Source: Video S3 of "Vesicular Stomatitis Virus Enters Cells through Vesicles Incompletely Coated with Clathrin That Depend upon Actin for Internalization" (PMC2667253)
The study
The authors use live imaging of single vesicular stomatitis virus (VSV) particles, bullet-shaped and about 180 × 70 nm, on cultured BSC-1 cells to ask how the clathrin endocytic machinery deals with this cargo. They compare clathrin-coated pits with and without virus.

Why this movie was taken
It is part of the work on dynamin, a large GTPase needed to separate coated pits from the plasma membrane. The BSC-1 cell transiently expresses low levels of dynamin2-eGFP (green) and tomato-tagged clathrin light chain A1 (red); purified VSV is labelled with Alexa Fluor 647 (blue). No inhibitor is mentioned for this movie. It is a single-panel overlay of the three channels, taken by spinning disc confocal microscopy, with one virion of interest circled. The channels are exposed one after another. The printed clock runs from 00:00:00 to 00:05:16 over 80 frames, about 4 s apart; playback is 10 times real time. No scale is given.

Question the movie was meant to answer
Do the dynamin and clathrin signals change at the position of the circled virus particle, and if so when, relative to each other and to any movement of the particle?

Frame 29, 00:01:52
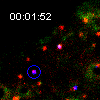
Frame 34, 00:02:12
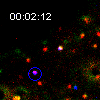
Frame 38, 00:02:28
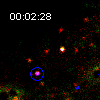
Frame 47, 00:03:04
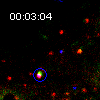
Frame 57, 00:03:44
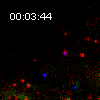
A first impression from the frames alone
Dynamin is briefly left at the old pit site and then appears on the displaced particle, with a faint residue behind. Seen: at 180 s the three signals overlap. At 184 s virus and clathrin are displaced inward while most dynamin remains toward the cell edge. At 188 s most dynamin lies on the displaced virus and coat, with a weak irregular trace at the former position. By 196 s dynamin is nearly gone. Inference: the pit may be pushed inward on a neck that stretches before it is cut, with dynamin redistributing along it. Established limit: the channels are exposed one after another, so a jump between exposures would also give the 184 s offset. The trace at 188 s is harder to explain that way but is near noise.

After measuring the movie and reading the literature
Dynamin trails one virus as it moves inward
At one of two virus-holding pits measured, the membrane-cutting protein dynamin was still at the old spot when virus and coat had begun to move inward, then most of it joined them one frame (4 s) later while a small part stayed behind for another 4–8 s.

First the limits. The full sequence was seen at one of two virus pits, in the only dynamin movie. The test that would decide its cause, simultaneous imaging or a known exposure order, could not be done. The within-movie repeat came out against: the second virion shows neither catch-up nor residue.

VSV is too long to be fully wrapped by clathrin, and the authors picture a half-coated pit with a bare neck, pushed in with help from actin and cut by dynamin. Dynamin and clathrin should then sit at opposite ends. The circled event looks like that.

At 180 s the signals overlap apart from a small fixed misregistration. At 184 s clathrin has moved about 2 px inward and virus about 1 px, while dynamin has not. The lag is 3.5 sd relative to clathrin and 5.8 sd relative to virus; ordinary frames reach 2.9. At 188 s dynamin jumps about 3 px and rejoins them; any remaining lag at 188-192 s is within that scatter. Nearby spots hardly move. Summed dynamin is near its peak at 188 s and nearly gone by 196 s.

The trace left behind is real signal. At the old site green is 48% of the new core at 188 s, against 7±3% in 17 reference frames, and 22% against 10±3% at 192 s. The dot at 192 s and the peak offset are visible in published Fig. 3A without comment.

The main doubt is technical. Channels were exposed in sequence, order unstated. A step falling between exposures would give the 184 s offset, though not readily the residue too. My attempts to recover the order failed. An equal single-frame offset also occurs at one non-viral spot, so the offset alone is not special to virus; two clean non-viral tracks show none.

So the sequence is seen, and dynamin on a trailing neck is the best account at about even odds. Neck, stretching, actin and the moment of scission are untested; scission could fall between 184 and 188 s, with dynamin divided between vesicle and membrane. The nearest paper opened measured a two-pool departure, about 70% with the coat and 30% fast, at ordinary PC12 pits; abrupt inward movement before fission is known for plaques. What is left as new is the spatial order at a single virus pit. It needs simultaneous imaging of many.

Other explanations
(1) Exposure-order artefact, about 0.3: the particle steps between the green and the other exposures. For: exposures are sequential, 50-150 ms, order unpublished; frame 47 alone fits. Against: such a step is unlikely per cycle (a few to about 10 per cent, my estimate); steady motion gives about 0.05-0.2 px against 1.1-1.5 px; it needs a further step within an exposure for the 48 residue and does not explain the dot at 49. Order could not be recovered. (2) Fission between 47 and 48, dynamin split between vesicle and membrane, no stretching: about 0.12; not separable from the best explanation at 4 s; two-pool loss is known. (3) Bystander dynamin patch or lateral pit slide: about 0.06; neighbours stay put, but non-viral spots can show offsets this large. (4) Noise, saturation or fixed misregistration: below 0.05.

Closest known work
PMC2409078 (opened), nearest: simultaneous two-colour TIRF in PC12; about 70% of dynamin leaves with clathrin, 30% leaves much faster (0.4-0.9 s). Same: most dynamin goes with the coat, a minority behaves differently. Differs: kinetics not position, no virus, and the fast pool is gone in under 1 s while the residue here lasts 4-8 s. Left as new: the spatial order at one virus pit. PMC2667253 (source, opened): same event and neck model, offset not measured. PMC2731173 (passages): plaques move abruptly inward before fission, dynamin2 enriched; axial offsets for AP-2 and epsin. PMC2947997 (passages): VSV length and actin; dynamin only cited. PMC3323523 (abstract only): dynamin-actin feedback. No paper found with a spatial dynamin lag at a virus pit.

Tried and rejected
Against or failed: second virion has no residue or catch-up. Non-viral low-background spots: 8 of 46 G-R offsets are below -1.8 px, mostly in tracks with scattered offsets that look mispaired (not checked by eye); two clean tracks (frames 43-48 and 72-77) stay between -0.07 and -0.75; one spot reaches -1.92, so a single-frame offset is not unique to virus. Exposure order: step-conditioned lag in S2 is biased by the red step; the matched test in S2 gave 6 of 20 events with green leading and none lagging, the reverse of an early green exposure, but on viewing they were merging or mislinked clusters, so no weight is given; main movie had 1 usable event. S2 circle detection returned nothing. S7 gave 0 and S8 3 red-blue events. Whole-movie spot baseline was too scattered (sd about 1.3 px). Plain centroids gave the same lag but suffer from saturation.

